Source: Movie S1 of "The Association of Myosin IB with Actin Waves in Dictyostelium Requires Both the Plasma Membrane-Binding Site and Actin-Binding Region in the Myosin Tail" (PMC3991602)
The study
The authors express GFP-tagged myosin IB, or versions with mutated or deleted regions, in live Dictyostelium amoebae lacking their own myosin IB (myoB-null, AX2 background). They ask which parts of the molecule govern its location relative to actin waves, F-actin formations that travel along the ventral (substrate-facing) cell membrane.

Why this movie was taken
It is an example recording of one head mutant, N154A, expected by analogy with other myosins to bind F-actin more strongly. Green is GFP-N154A; red is mRFP-lifeact, which binds F-actin. Three panels show the same field: green left, red middle, and a grey transmitted-light view right (type not stated). Cells were starved for 30 min, then given 1 µM latrunculin A, a low dose used here as the standard condition for following waves. Live confocal imaging, 63× lens, optical slice about 1 µm unless stated otherwise; one frame every 5 s for 200 s. No clock or scale bar is printed.

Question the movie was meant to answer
Where are F-actin and the mutant myosin within the cell, how does each distribution change over time, and how do the two compare?

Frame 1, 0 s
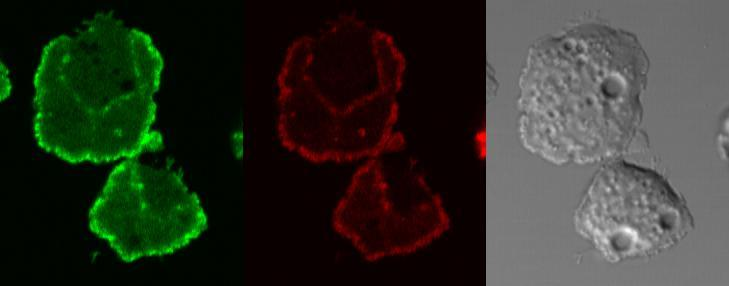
These are Dictyostelium amoebae whose only myosin IB is the GFP-tagged N154A mutant. Myosin IB is a single-headed motor: its head binds F-actin, and its tail binds phosphoinositides and also carries a second actin site (PMC12676778), so either end could decide where it sits. In other work, Dictyostelium cells recovering from latrunculin form actin waves: Arp2/3-rich F-actin bands that travel along the ventral membrane, carry myosin IB at their front, and separate a PIP3-rich inner territory from an external area (PMC2851664). If N154A holds actin more tightly, the test is whether the mutant follows F-actin or keeps a pattern of its own.

A wave already seems to be present in the larger cell, where lifeact marks a U-shaped line across the ventral surface. Lifeact is about twice as high between this line and the sides and lower margin as in the area the line encloses, which opens onto a ragged, spiky edge. The outer band is therefore probably the wave's inner territory, and the spiky side the external area. The smaller cell is divided similarly.

GFP-N154A lies along the same line, but weakly and in patches. It is about equally concentrated at the side and lower margins, also rich in lifeact, and low at the spiky edge. Its diffuse pool is only about 1.4 times higher over the territory than outside it, so much of that pool is probably cytoplasmic. One frame cannot show which way the line travels.

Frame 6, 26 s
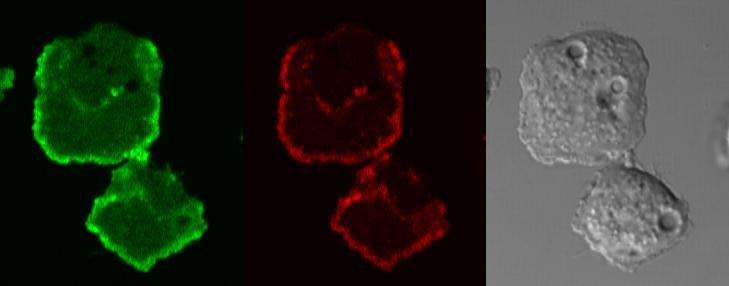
The larger cell's wave is reorganizing more than travelling. The middle of its lifeact line stays roughly in place, while the side arms break up: the left one fades to remnants and the right dissolves into a patchy zone against the margin. Actin along the wave is probably turning over, assembling and disassembling unevenly, rather than sliding as an intact cable.

The smaller cell changes faster, mostly after 15 s. Its F-actin-bordered territory withdraws from the corner facing its neighbour, leaving lifeact patches there, and a new border now crosses the cell. This suggests that the external area is expanding.

GFP-N154A follows these rearrangements weakly, on the shortened line, in the new border and in a bright spot also rich in lifeact. Its strongest signal remains at the margins. That fits F-actin association, but membrane binding could contribute.

In the smaller cell, a large vacuole vanishes between 10 and 15 s, probably a contractile vacuole discharging.

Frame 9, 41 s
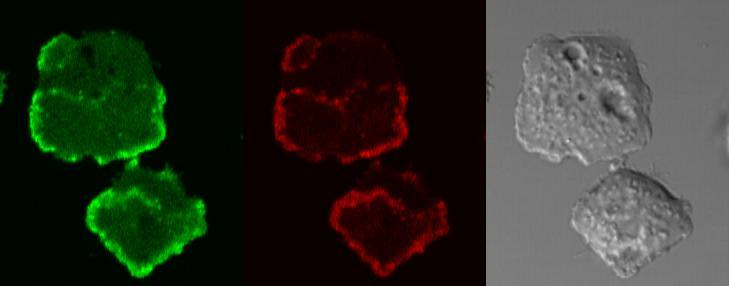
In the larger cell, the external area breaks through to both sides, splitting the F-actin-bordered territory in two. By 31 s F-actin has thinned at one margin above the line, and by 36 s a new border links the line's middle to both sides. This leaves a large territory and a small corner island, ringed by lifeact at 41 s. The opposite upper margin loses its F-actin. Probably Arp2/3 assembly stops locally at these margins while new borders assemble, the middle shifting little.

GFP-N154A disappears from the same margins and appears along the new border, still weaker there than at the remaining edges. The edge signal is therefore not fixed, but follows actin-rich territory. Actin binding could explain this, as could a membrane lipid that changes with it.

The smaller cell's new border persists and GFP-N154A strengthens along it. A second vacuole, present near its outer corner since the start, vanishes between 36 and 41 s, while a small one appears by 36 s where the first had vanished. That refilling supports contractile vacuole activity, probably at more than one site in this cell.

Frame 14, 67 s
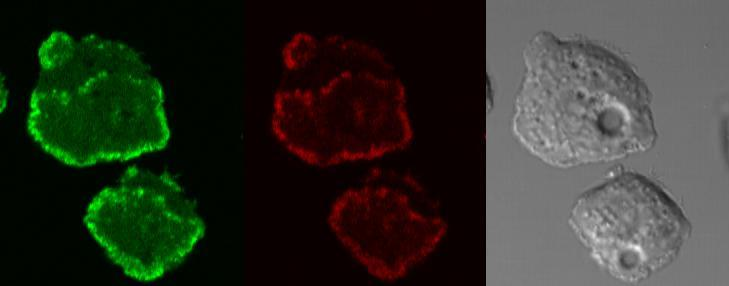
The larger cell's F-actin-bordered territory now advances into the external area, reversing its earlier retreat, by losing part of its border and rebuilding it further out. The right half of the lifeact line fades by 46-51 s while the left half persists as dots. F-actin patches then appear behind the gap, and by 67 s a new arched border has formed beyond the old position. This supports local disassembly and probably fresh Arp2/3 nucleation over a sliding cable. The corner island persists, shrinking into a rounded knob.

GFP-N154A fades with the old segment and appears on the new arch within the same 5 s sampling, so it tracks F-actin without a visible lag, though margins remain stronger. Co-recruitment by a membrane lipid is still possible.

The smaller cell's border fragments, then regains a segment toward its outer corner, also carrying GFP-N154A. Its ventral speckles sharpen at 67 s, which a slight focus shift could exaggerate.

The larger cell's upper vacuole vanishes between 51 and 56 s, probably discharging, while another swells.

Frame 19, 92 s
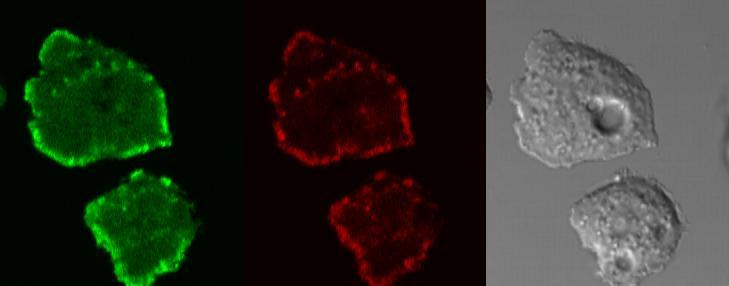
In the larger cell, the F-actin border keeps moving into the external area while changing from a nearly continuous line into separate foci. Its right part joins the arch by 72 s, the line breaks into dots at 77-82 s, and by 92 s the dots lie slightly further out toward the spiky margin. Actin assembly has probably weakened and become confined to scattered sites, so the front advances piecemeal.

GFP-N154A sits in the same foci and dims along them by about 40% between 72 and 92 s, while lifeact there falls only about 15%. The mutant therefore follows the front's position, but its amount need not match F-actin's; the cell edges still hold most of it.

The corner island loses its inner border after 77 s, keeping both labels on its outer edge. Between 87 and 92 s, the adjoining side margin retracts locally into a notch.

The smaller cell's internal border also fragments. One lower flank indents by 82 s and has nearly straightened again by 92 s, as the opposite lower flank starts to dent. The transmitted outline shows the same dents, so the margin itself probably retracts, with both labels still along it.

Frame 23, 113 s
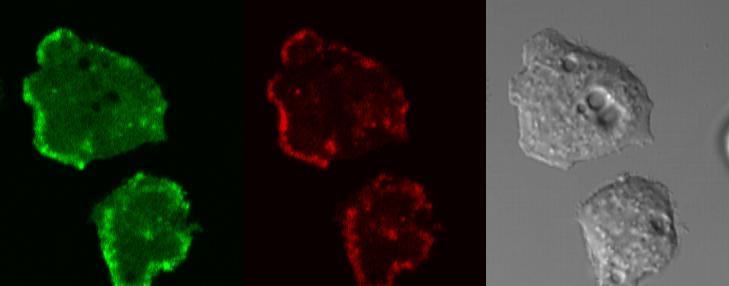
The larger cell's F-actin-bordered territory now retreats from the margin facing its neighbour. Both labels thin mid-edge by 97 s, and the opening widens toward the right corner. By 113 s this margin is smooth, concave and nearly bare, with patches inside the corner and a short inward spur where the remaining edge ends. Probably assembly fails locally and the weakened margin draws in, while patches begin a new border. On the opposite side, the advancing foci fade or reach the spiky margin by about 103 s, and the corner knob regains its ring.

GFP-N154A leaves the same edge, spreading as a soft inner band at 103 s before collecting in a few patches. Lifeact patches there are more numerous, so enrichment again does not match F-actin one for one.

In the smaller cell, both labels build up along the upper outer margin by 97-103 s, where its external area had reached the edge, while a gap opens further down the same side. By 108-113 s they withdraw inside the upper-left corner, leaving a faint rim, and share a central spot. The newer lower dent deepens in both the fluorescent and the transmitted outline, so this flank really draws in; the cell's lowest part is outside the field.

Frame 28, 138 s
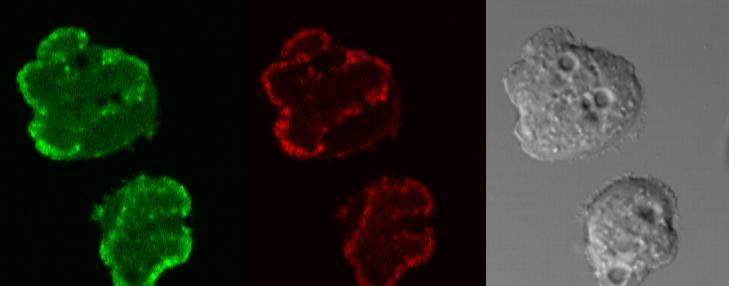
The larger cell's external area expands inward until a new F-actin front assembles behind it and stalls it. Scattered patches and a diffuse band at 118-123 s become a nearly continuous border by 128 s, crossing from the inward spur to the opposite shoulder and leaving a dim rim outside. This supports the earlier guess that the patches seeded a border; rapid Arp2/3 nucleation along the territory's edge is probable. The front then moves little. A second, fainter border appears near the corner knob as the adjacent margin loses both labels, and the knob's ring closes again.

GFP-N154A forms the new border with lifeact within the 5 s sampling, but by 138 s it has broken into patches while the lifeact line stays more continuous. The mutant is therefore recruited with F-actin, yet appears to leave or dim sooner, suggesting that F-actin alone does not set its amount.

In the smaller cell, both labels sharpen along the upper-left border by 128 s, and two arms extend inward from a side notch, probably flanking a new external area.

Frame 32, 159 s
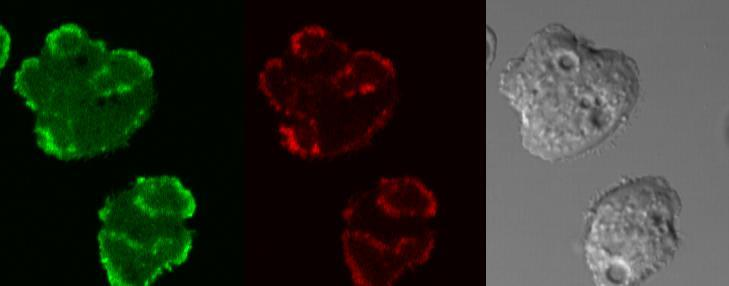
The larger cell's F-actin-rich territory breaks up into separate peripheral islands as the external area spreads into the cell centre. The border that had seemed to stall this retreat was only temporary: its middle thins by 149 s, while new lifeact borders close behind the shoulder lobe and rise inward from the lower corner. By 159 s the shoulder lobe is nearly ringed, the corner knob is compact and a thin arc remains on the far side lobe. Actin assembly has probably failed centrally and restarted along the shrinking islands' edges.

The smaller cell splits similarly. The arms from its side notch join borders across the cell by 154 s, leaving two territories with a low-F-actin band between, which supports the new external area I suggested.

GFP-N154A redistributes with lifeact onto these borders in both cells, but in the larger cell it nearly fades from the lower corner's inner arm by 159 s while lifeact persists there in places. The mutant thus tracks the territories' edges, again without matching F-actin's amount.

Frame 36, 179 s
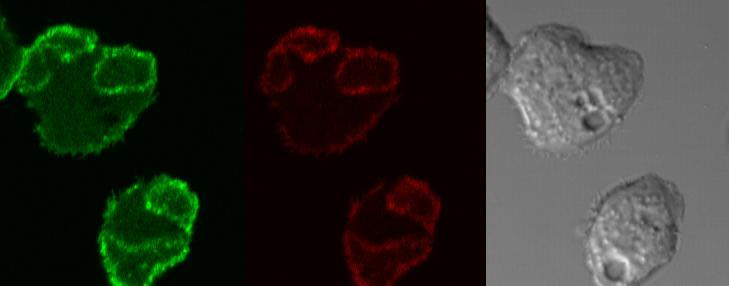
The larger cell is consolidating F-actin into a few closed peripheral territories while the external area takes the rest of its ventral surface. The lower-corner island collapses to a compact patch by 164 s and is nearly gone by 169 s, leaving a thin, spiky margin. The shoulder lobe's ring meanwhile closes into a continuous oval. The knob broadens from 169 s, and by 179 s its edge joins that of the side lobe, which has built its own inner border and now touches a neighbouring cell. Probably actin assembly fails in one island while Arp2/3 nucleation persists around the survivors.

GFP-N154A vanishes with the lost island and outlines the same rings, its inner border on the shoulder lobe now matching the outer edge. That supports recruitment to territory borders, not just the cell edge. Lifeact fades on the borders, but at 179 s the diffuse signal of both labels also dips by 10-20% inside and outside the territory. A slight focus shift therefore probably contributes, and there is no clear sign of bleaching; late intensity comparisons remain weak.

In the smaller cell, the upper territory shrinks toward its outer corner, the lower border smooths, and the side notch closes as the margin spreads back.

The larger cell's upper vacuole vanishes between 164 and 169 s, probably discharging.

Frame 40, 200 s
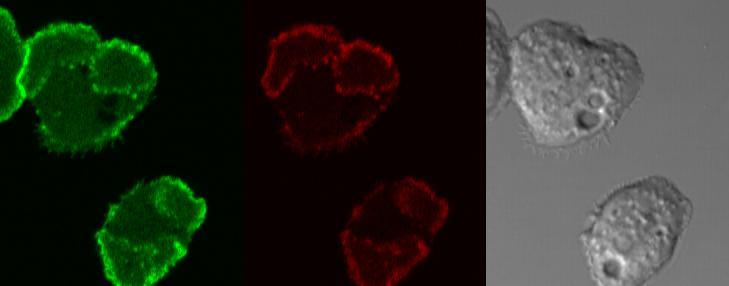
The larger cell fuses two F-actin-bordered territories into one. The inner borders of knob and side lobe open where they meet, and by 190-195 s a single elongated territory follows the margin, with one inner border. Probably actin assembly stops where the two meet and continues along the shared outline. The shoulder lobe stays separate but presses close. By 200 s the middle of the merged territory's inner border has broken into dots, as the earlier front did, while the shoulder's inner border stays nearly continuous.

GFP-N154A follows the merger without a visible lag. Both labels become dotted together on the merged inner border, but on the side lobe's arm GFP-N154A falls by about 40% between 195 and 200 s while lifeact barely changes. Over the movie the mutant thus tracks F-actin borders and margins, but in different proportion, so membrane binding may contribute. Its bright line at the neighbour contact, measured above the cytoplasm, is about the sum of the two cells' free margins, so two membranes probably add up. The neighbour has no detectable lifeact yet still holds GFP-N154A at its edge, so the edge signal neither needs lifeact expression nor leaks into its channel.

In the smaller cell, the external area reaches the outer side, where the margin between the two territories loses both labels, and the lower border turns patchy.

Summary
These Dictyostelium amoebae repeatedly build and dismantle F-actin borders that divide the ventral surface into F-actin-bordered territories and external area. I take the bordered side to be the wave's inner territory because lifeact is about twice as high there, without a PIP3 marker to confirm it. In the larger cell, one broad territory (0 s) splits by 41 s into a large part and a corner island. Its border then advances by losing old segments and rebuilding further out (46-92 s). From about 97 s the territory retreats, pauses behind a new front (128-138 s) and breaks into peripheral islands by 159 s. One island collapses by 169 s, and two others fuse by 190-195 s. The smaller cell shifts its border by 26-41 s and splits in two by 154-159 s. GFP-N154A redistributes with lifeact throughout, also filling the cytoplasm diffusely. Borders probably move by local Arp2/3 assembly and disassembly; some form anew from patches. Head binding to actin, tail binding to lipid or actin, or a combination could recruit the mutant.

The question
F-actin lies at territory borders and adjoining cell margins, with less in the external area. GFP-N154A occupies the same places plus the cytoplasm; through 164 s the two labels correlate closely inside the larger cell (r about 0.84-0.95), with no lag resolved at 5 s sampling. At 0-41 s GFP-N154A is strong at margins and weak on inner borders; by 159-179 s the shoulder lobe's inner border matches its outer edge. Both labels leave retreating edges (41, 113 s) and join new borders within one 5 s interval. Proportions differ: relative to lifeact, GFP-N154A is lower on inner borders than at margins through most of the movie, and it dims sooner on some of them (87-92, 138, 159, 200 s). Total lifeact holds steady to 138 s and is about a fifth lower by 179-200 s as the islands shrink, so bleaching is probably minor. The movie answers distribution and timing clearly, proportion only partly. Without wild-type myosin IB, it cannot show what the mutation changes.

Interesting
1. Margins change with the territory behind them. Where external area reaches an edge, both labels usually thin and the edge becomes smooth, concave or spiky (113, 169 s), while islands form rounded lobes (159 s). Ventral territory state may govern edge protrusion and adhesion. Association: fairly sure; cause: unsure. Test: image a PIP3 reporter with interference reflection, and inhibit Arp2/3.

2. Two territories fuse where their inner borders meet, leaving one outline (179-195 s), yet the shoulder lobe pressing against them stays separate through 200 s. Fusion and splitting of waves are known in these cells (PMC2851664). Actin assembly may need external area on one side, so it stops where two fronts meet. Fusion: fairly sure; mechanism: speculative. Test: score many encounters with Arp2/3 and PIP3 markers, using faster TIRF.

3. GFP-N154A forms a bright line at the contact with a neighbour that has no detectable lifeact (200 s). Above the cytoplasm it is about the sum of the two cells' free margins, so two membranes probably add up and no extra contact recruitment is needed. Confidence is moderate, from one contact. Test: contact GFP-expressing cells with unlabelled cells, normalizing to a membrane dye.

